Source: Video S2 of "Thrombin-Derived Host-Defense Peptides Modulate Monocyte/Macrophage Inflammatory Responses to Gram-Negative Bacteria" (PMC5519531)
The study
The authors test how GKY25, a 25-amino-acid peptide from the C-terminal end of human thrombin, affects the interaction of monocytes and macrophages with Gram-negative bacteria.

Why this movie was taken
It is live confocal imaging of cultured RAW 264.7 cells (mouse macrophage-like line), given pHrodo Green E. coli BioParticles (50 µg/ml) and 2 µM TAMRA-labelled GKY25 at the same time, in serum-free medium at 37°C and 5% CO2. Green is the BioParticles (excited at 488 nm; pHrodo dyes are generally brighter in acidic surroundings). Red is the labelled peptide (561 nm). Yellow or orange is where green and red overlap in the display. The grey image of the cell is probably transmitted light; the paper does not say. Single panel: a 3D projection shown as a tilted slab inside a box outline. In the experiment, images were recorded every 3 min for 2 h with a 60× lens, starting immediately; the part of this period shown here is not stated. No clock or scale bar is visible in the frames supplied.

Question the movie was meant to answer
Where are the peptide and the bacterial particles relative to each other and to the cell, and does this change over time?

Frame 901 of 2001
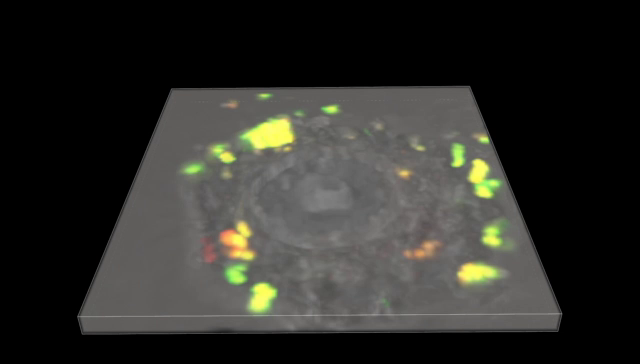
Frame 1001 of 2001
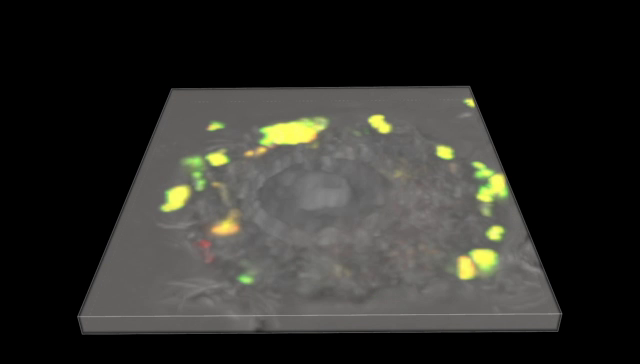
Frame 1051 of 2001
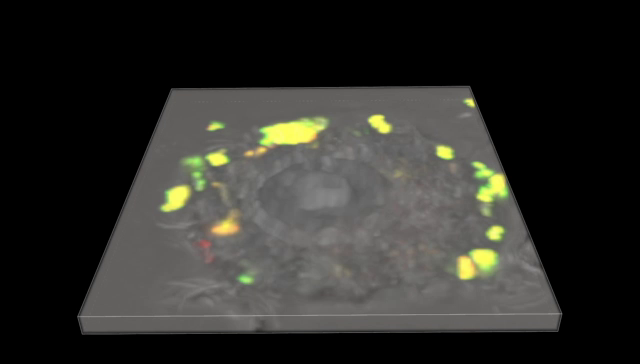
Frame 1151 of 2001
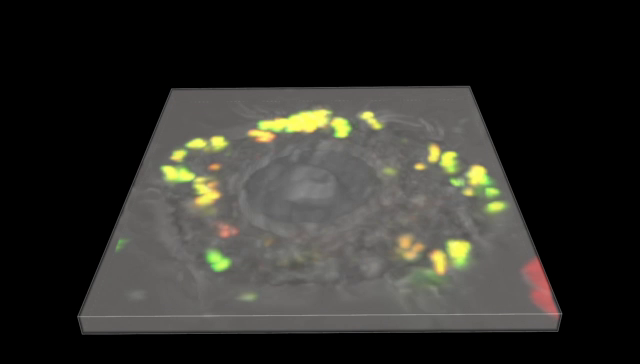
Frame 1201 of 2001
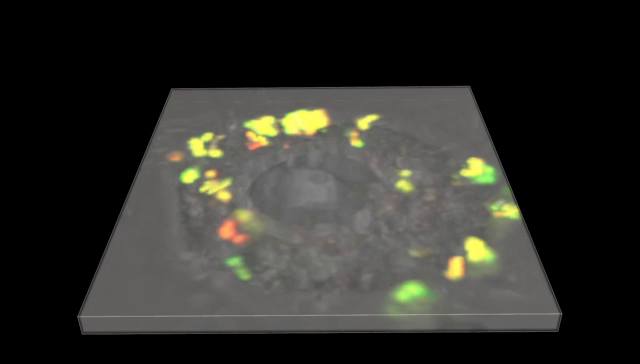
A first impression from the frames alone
Peptide-dominated bodies build up inside while margin bacteria keep both labels about equal. Seen: from about frame 801, bodies within the outline carry much more TAMRA-GKY25 than pHrodo, and margin particles in the same frames carry both. Known: pHrodo should brighten in acid, so ordinary phagosome maturation predicts the opposite shift. Inference: peptide accumulates separately, bacterial label is lost to digestion, dense TAMRA quenches pHrodo, or these compartments do not acidify strongly. A peptide that alters maturation of the phagosome carrying it is a further possibility.

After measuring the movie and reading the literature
Engulfed bacterial clump loses green, keeps peptide
In one clearly followed case, a clump of killed bacteria coated with a red-labelled peptide lost about two-thirds of its green bacterial signal within roughly ten minutes of being swallowed by a macrophage while keeping its red signal; why is untested, and not every clump does this.

Macrophages here swallow killed E. coli particles coated with a red-labelled thrombin peptide. No peptide-free live movie, second bacterial dye or acidification block exists, so the cause of any colour change is untested. What can be tested is whether it is there.

It is. In Video S2 (one cell) the green-to-red ratio is lower inside the outline than at or beyond the margin at 25 of 25 time points from frame 801 (medians 0.72 and 1.03). Red-dominant objects are 40% inside and 13% outside. The shift begins nearer frames 625-725, 60% of inner objects are not red-dominant, and margin yellow is often clipped, so 'about equal' is too strong.

Video S1 shows how one such body arises. An orange aggregate beside a cell is drawn in at 36-42 min. Its total red stays at roughly 32-40 thousand units, while total green falls from about 15 to about 5-6 thousand. The nearby extracellular clump does not step. This is one event. A scan of all trackable objects found a halving or more in 2 of 25 testable tracks: this one, and a second inside another cell that is confounded because red puncta merge with it, although its late green fall (13.8 to 6.0 thousand at 60-66 min) is in the same direction. The other 23 changed by 0.67 to 1.13 fold.

Some results go against a general rule. A clump overlapping the lower-left cell reddened only gradually, about as its extracellular neighbour did, and a yellow patch within the outline briefly grew; it may lie under the cell. The whole field reddens, from 1.22 to 0.24. Pure red material occurs outside, and the authors report uptake of peptide alone. I therefore hold that one aggregate lost green on entry (about 90%), and that most large red bodies arise this way only at about 55%.

For mechanism, an acid-bright pHrodo should rise; its signal in other macrophages needs acidification. Failure to acidify would not cut green threefold. Quenching by TAMRA, a green label that dims in acid, or dye oxidation or release remain. In Fig. 3A, unlabelled peptide on particles did not lower whole-well green, which leans against the peptide itself.

The nearest paper is the source, which reports coating, colocalization and peptide-alone uptake. Fig. 2 shows orange near nuclei and green at rims without comment, and the particle-only control is a fixed endpoint. What remains new is a timed green loss in one followed aggregate, probably a dye effect and of modest interest.

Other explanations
1. Peptide taken up alone: real for small puncta (stated by the paper; pure red material outside at S2 frame 1177). It contributes to the confounded second track. As main source of large red bodies: about 25%. It cannot explain the clean event.
2. Bleaching/ageing or peptide loading everywhere: a real background. S1 field G/R 1.22 to 0.24; an extracellular clump fell 1.31 to 0.47 over 0-45 min. It may explain the gradual lower-left clump. As sole cause of the clean step: about 5%.
3. Clipping/display: exaggerates margin yellow in S2 (S1 margins are themselves 0.25-0.5); 14-37% of the tracked aggregate's pixels are red-clipped, so red constancy is approximate.
4. Failure to acidify: predicts no brightening, not a threefold fall; about 5%.
5. Altered maturation by peptide: untested; Fig. 3A leans against a large loss caused by unlabelled peptide.
6. Digestion: ten minutes is fast and area is kept; possible later.

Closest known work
Nearest: PMC5519531 (source, opened): same cells, particles and peptide; already reports coated-particle uptake, colocalization and peptide-alone uptake. Left as new: the timed loss of green with red kept in one followed aggregate, and the inner/margin ratio difference.
PMC7555347 (opened passages): TAMRA LL-37 inside macrophages in endosomes, and in endosomes/lysosomes with mycobacteria; retained labelled peptide, fixed imaging, no bacterial-dye loss.
PMC5012892 (opened passages): pHrodo E. coli particles in mouse macrophages; bafilomycin abolishes signal, i.e. acid should raise it; no peptide.
PMC7076200 (opened passages): longer thrombin fragments aggregate bacteria, citing phagocytosis in vitro; no dye ratio.
PMC10456865 (opened with search words, no matching passage): pHrodo plus proteolysis beads; abstract only used.
PMC7970306 (not opened, abstract only): CRAMP and E. coli elimination.

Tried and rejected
- My earlier 85% for 'most large red bodies': lowered to 55% after the scan found 1 clean and 1 confounded event and an apparent counterexample.
- My earlier suggestion that green under-reports uptake with this peptide: dropped for unlabelled peptide, since Fig. 3A does not show a fall.
- Fixed boxes on S2 lower-left and upper-left bodies missed or mixed moving bodies; used only for the pure-red object.
- S1 upper-left shoulder box: 0.20 at 45 min to 0.10-0.13 from 54-57 min, low from the start and mixing bodies; not counted as an event.
- S1 large clump as whole-movie bleaching control: mass moves, so used only over a short window.
- Object p value as independent evidence; start at frame 801; yellow read as equal dye: all rejected.
- Nine searches found no direct precedent in openly licensed titles and abstracts.

